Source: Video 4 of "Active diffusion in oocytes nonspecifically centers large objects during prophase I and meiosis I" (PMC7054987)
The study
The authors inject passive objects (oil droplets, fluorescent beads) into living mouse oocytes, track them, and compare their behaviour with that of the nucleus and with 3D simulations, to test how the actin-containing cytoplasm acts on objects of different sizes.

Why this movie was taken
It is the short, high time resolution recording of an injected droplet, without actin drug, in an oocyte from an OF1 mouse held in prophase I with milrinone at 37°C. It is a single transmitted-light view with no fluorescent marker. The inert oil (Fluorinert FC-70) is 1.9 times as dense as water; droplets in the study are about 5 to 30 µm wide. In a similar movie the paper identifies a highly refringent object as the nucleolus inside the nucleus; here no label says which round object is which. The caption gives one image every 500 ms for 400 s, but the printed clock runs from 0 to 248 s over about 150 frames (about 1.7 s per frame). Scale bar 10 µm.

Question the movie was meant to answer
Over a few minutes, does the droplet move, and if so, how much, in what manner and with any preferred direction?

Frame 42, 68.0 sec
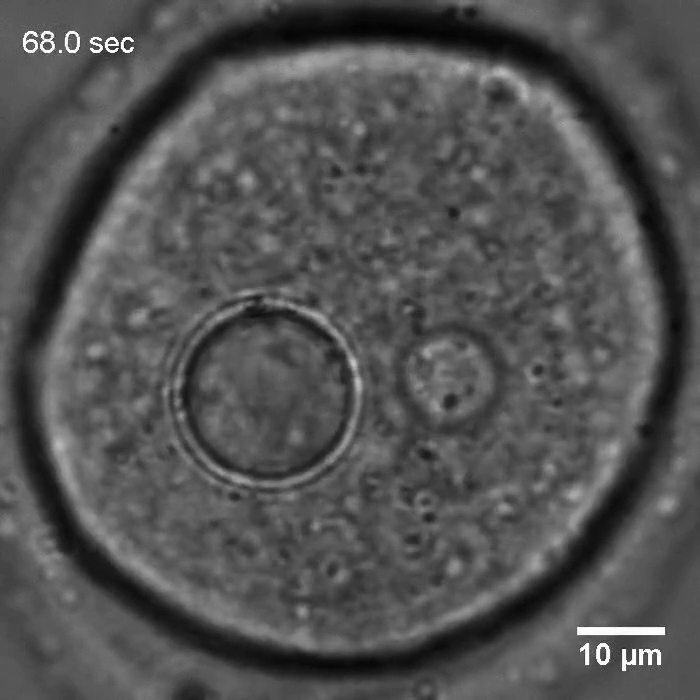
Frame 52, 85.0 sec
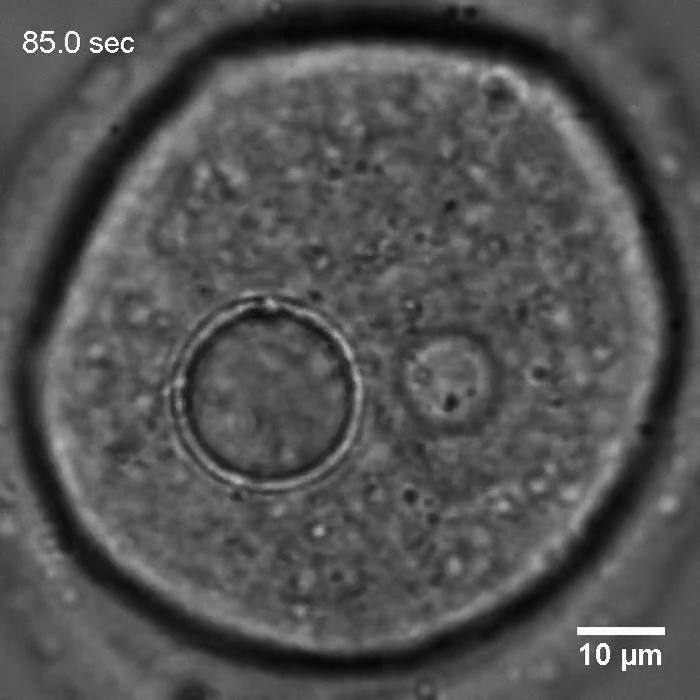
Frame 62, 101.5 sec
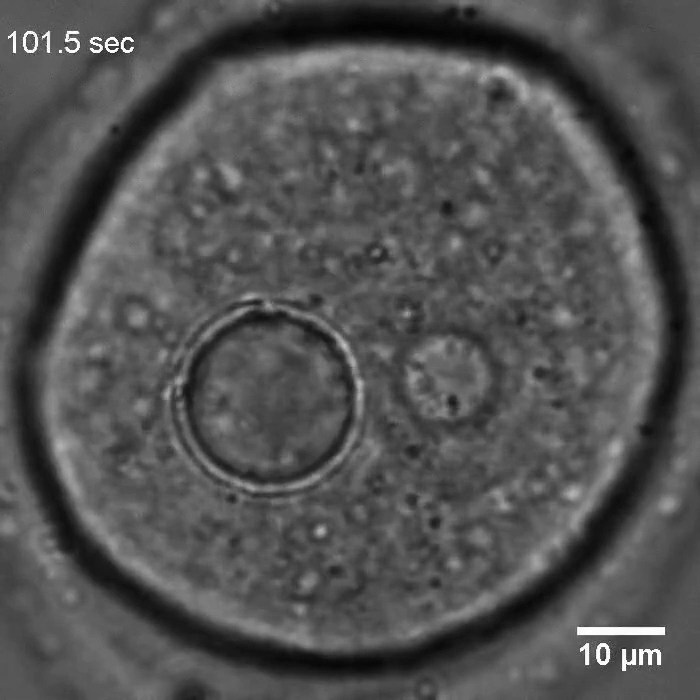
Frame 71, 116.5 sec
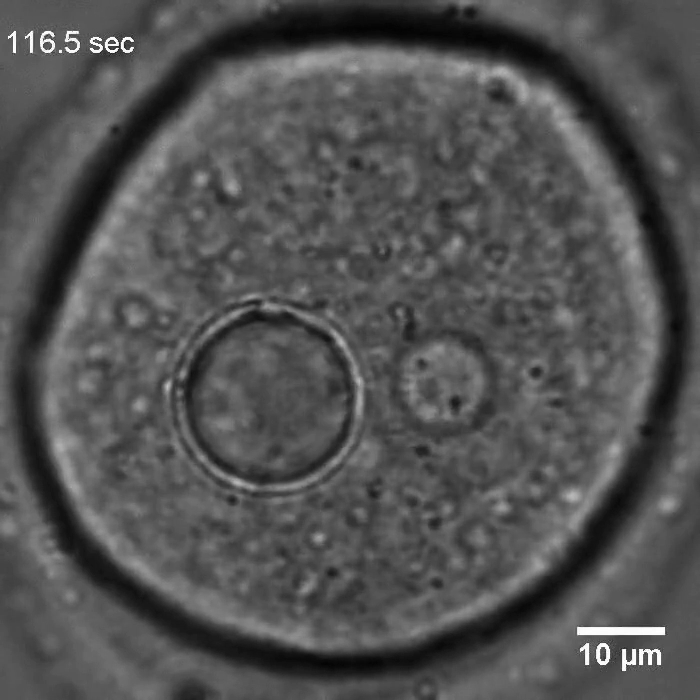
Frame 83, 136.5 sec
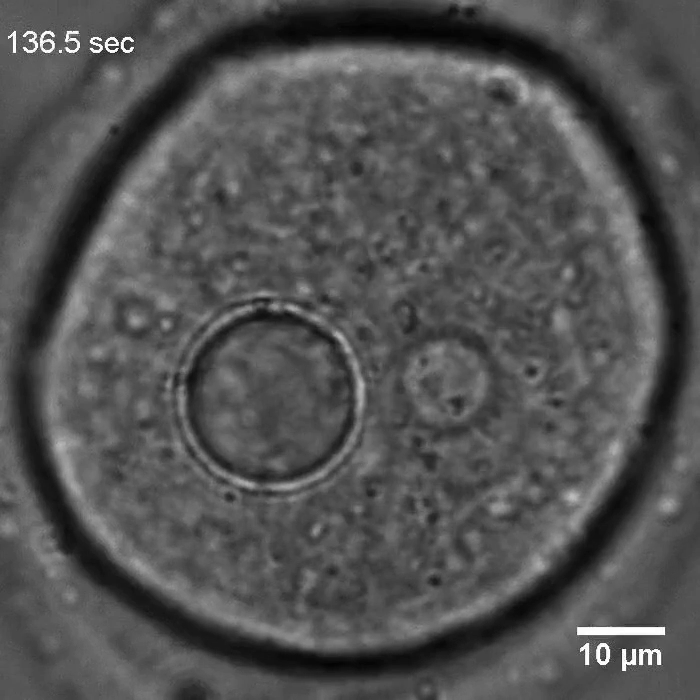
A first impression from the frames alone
The droplet and the smaller body approach each other from both sides. Seen in frames: the strip of cytoplasm between the two bodies narrows from about 6 µm near 68 s to about 3.5 µm at 248 s. Both bodies contribute, and the cortex stays still, so stage drift or one shared flow cannot explain it. Inference: if each body shields the other from active pushes, or if the strip between them holds fewer active vesicles, the medium could draw them together much as a depletion force does. Both could also be responding separately to the same centring bias, or this could be chance. The smaller body changes contrast, so part of its shift may be axial.

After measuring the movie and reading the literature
An oil drop and nucleolus drift closer
In one mouse egg cell an injected oil drop and a smaller body, probably the nucleolus, came about 2.8 µm closer in the image over three minutes; random active jostling plus the already reported pull towards the cell centre could account for this, but one pair cannot settle the cause.

First, what could not be tested. There is one pair in one undrugged short movie, no 3D data, and my comparison of vesicle activity in the gap did not run. Cause is therefore inferred.

The approach itself is in the pixels. The apparent gap rises from about 5.3 to 6.1 µm in the first 65-68 s, then falls to about 3.4 µm at 248 s; three ways of locating the small body agree, and template matching gives the same displacements. The droplet contributes 1.68 µm and the small body 1.17 µm. Drift and apparent size cannot explain it.

The small body is probably the nucleolus. It resembles the object the paper so names in Video 3 and the one arrowed as nucleus in Fig. S4A. If so, part of the strip may be nucleoplasm: the paper's nucleus is 25 µm wide, while the droplet edge lies about 11, later 8 µm from the nucleolus centre. An eccentric nucleolus could still leave cytoplasm between them. I could not see the envelope, and the texture evidence is mixed.

Droplet and nucleolus lie on opposite sides of my estimated oocyte centre, each about 11 µm away, so the centring that the paper reports predicts approach without mutual force. The body's path fits this: 1.42 of 1.46 µm is centreward. The droplet's fits less well: it points more to the body than to the centre (1.68 against 1.14 µm). Centring at about 0.09 µm/min is also too slow to supply more than some tenths of a micrometre. The rest would be active wandering. This droplet is livelier than average, with a 200 s MSD of 3.2 µm² against about 1 in Fig. 2D.

Chance is not an easy fit. With the published diffusion coefficient so large a fall occurs in about 2% of runs, and in 0.2-5% of sign-flip runs; net change over the film gives P of 0.03-0.25. The stretch was chosen after looking, and motion is persistent, so these overstate the surprise. Steps of the two bodies are weakly correlated, but the value at 40 s in x, -0.26, has the sign attraction would give.

In one cytochalasin D oocyte both bodies nearly stop, which fits actin-driven motion but does not separate attraction from centring. In Video 3 droplet and nucleolus come together over hours and overlap, and Fig. S2 reports a droplet that encounters the nucleus. What is left as new is one short gap trace. Attraction is neither shown nor excluded; I rate it low.

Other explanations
As main cause: 1. Active-bath (depletion-like) attraction, about 8%. For: both bodies contribute, points (a), (b) and (d). Against: centring predicts the same sign, sideways motion is of similar size, and the pair separated before 68 s. Vesicle density and speed in the gap were not measured. 
2. Other causes, about 17%: local flow (patches left of and above the droplet moved +0.23 to +0.40 µm in x and +0.40 µm in y, the droplet's direction, but scatter is 0.5-0.8 µm; right of the body, +0.08, -0.24 µm), or the nucleolus shifting inside a still nucleus (untested, envelope not seen). 
As contributor: projection or axial motion. Droplet and nucleus can lie in different Z planes (Fig. 3A) and images overlap in Video 3 and Fig. S2A. The in-plane centroid shifts are real, but the 3D gap is unknown. 
Stage drift or tracking error as the whole cause: under 1%.

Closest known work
Nearest and opened: PMC7054987 (source). Same: droplet and nucleus both move to the centre and meet. Left as new: only the minutes-scale gap trace of one pair. PMC9424315 (opened, passages only): cytoplasmic forces stir the nucleus and its condensates in mouse oocytes; no droplet. PMC7511345, PMC7367348 (search abstracts only): simulated attraction or repulsion between bodies in active baths, not cells. PMC11066042 (search abstract only): one passive droplet in active turbulence.

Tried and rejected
A halo-edge tracker lost the body by about 100 s and was discarded. The nuclear envelope search gave a dark ring of about 10 µm radius and a bright ring, in two of four windows near the upper search limit, with no positive control; not used. Texture around the body is lower at 8-11 µm (9.4-9.9) than at 14-16 µm (11.6-12.2), a hint of a nucleus, but at 6-7 µm it is 11.0-11.1, which does not fit an empty surround, and activity shows no clear dip. A comparison of activity in the gap with matched sectors was written but did not run because calls ran out, so the vesicle-poor-gap idea is untested.

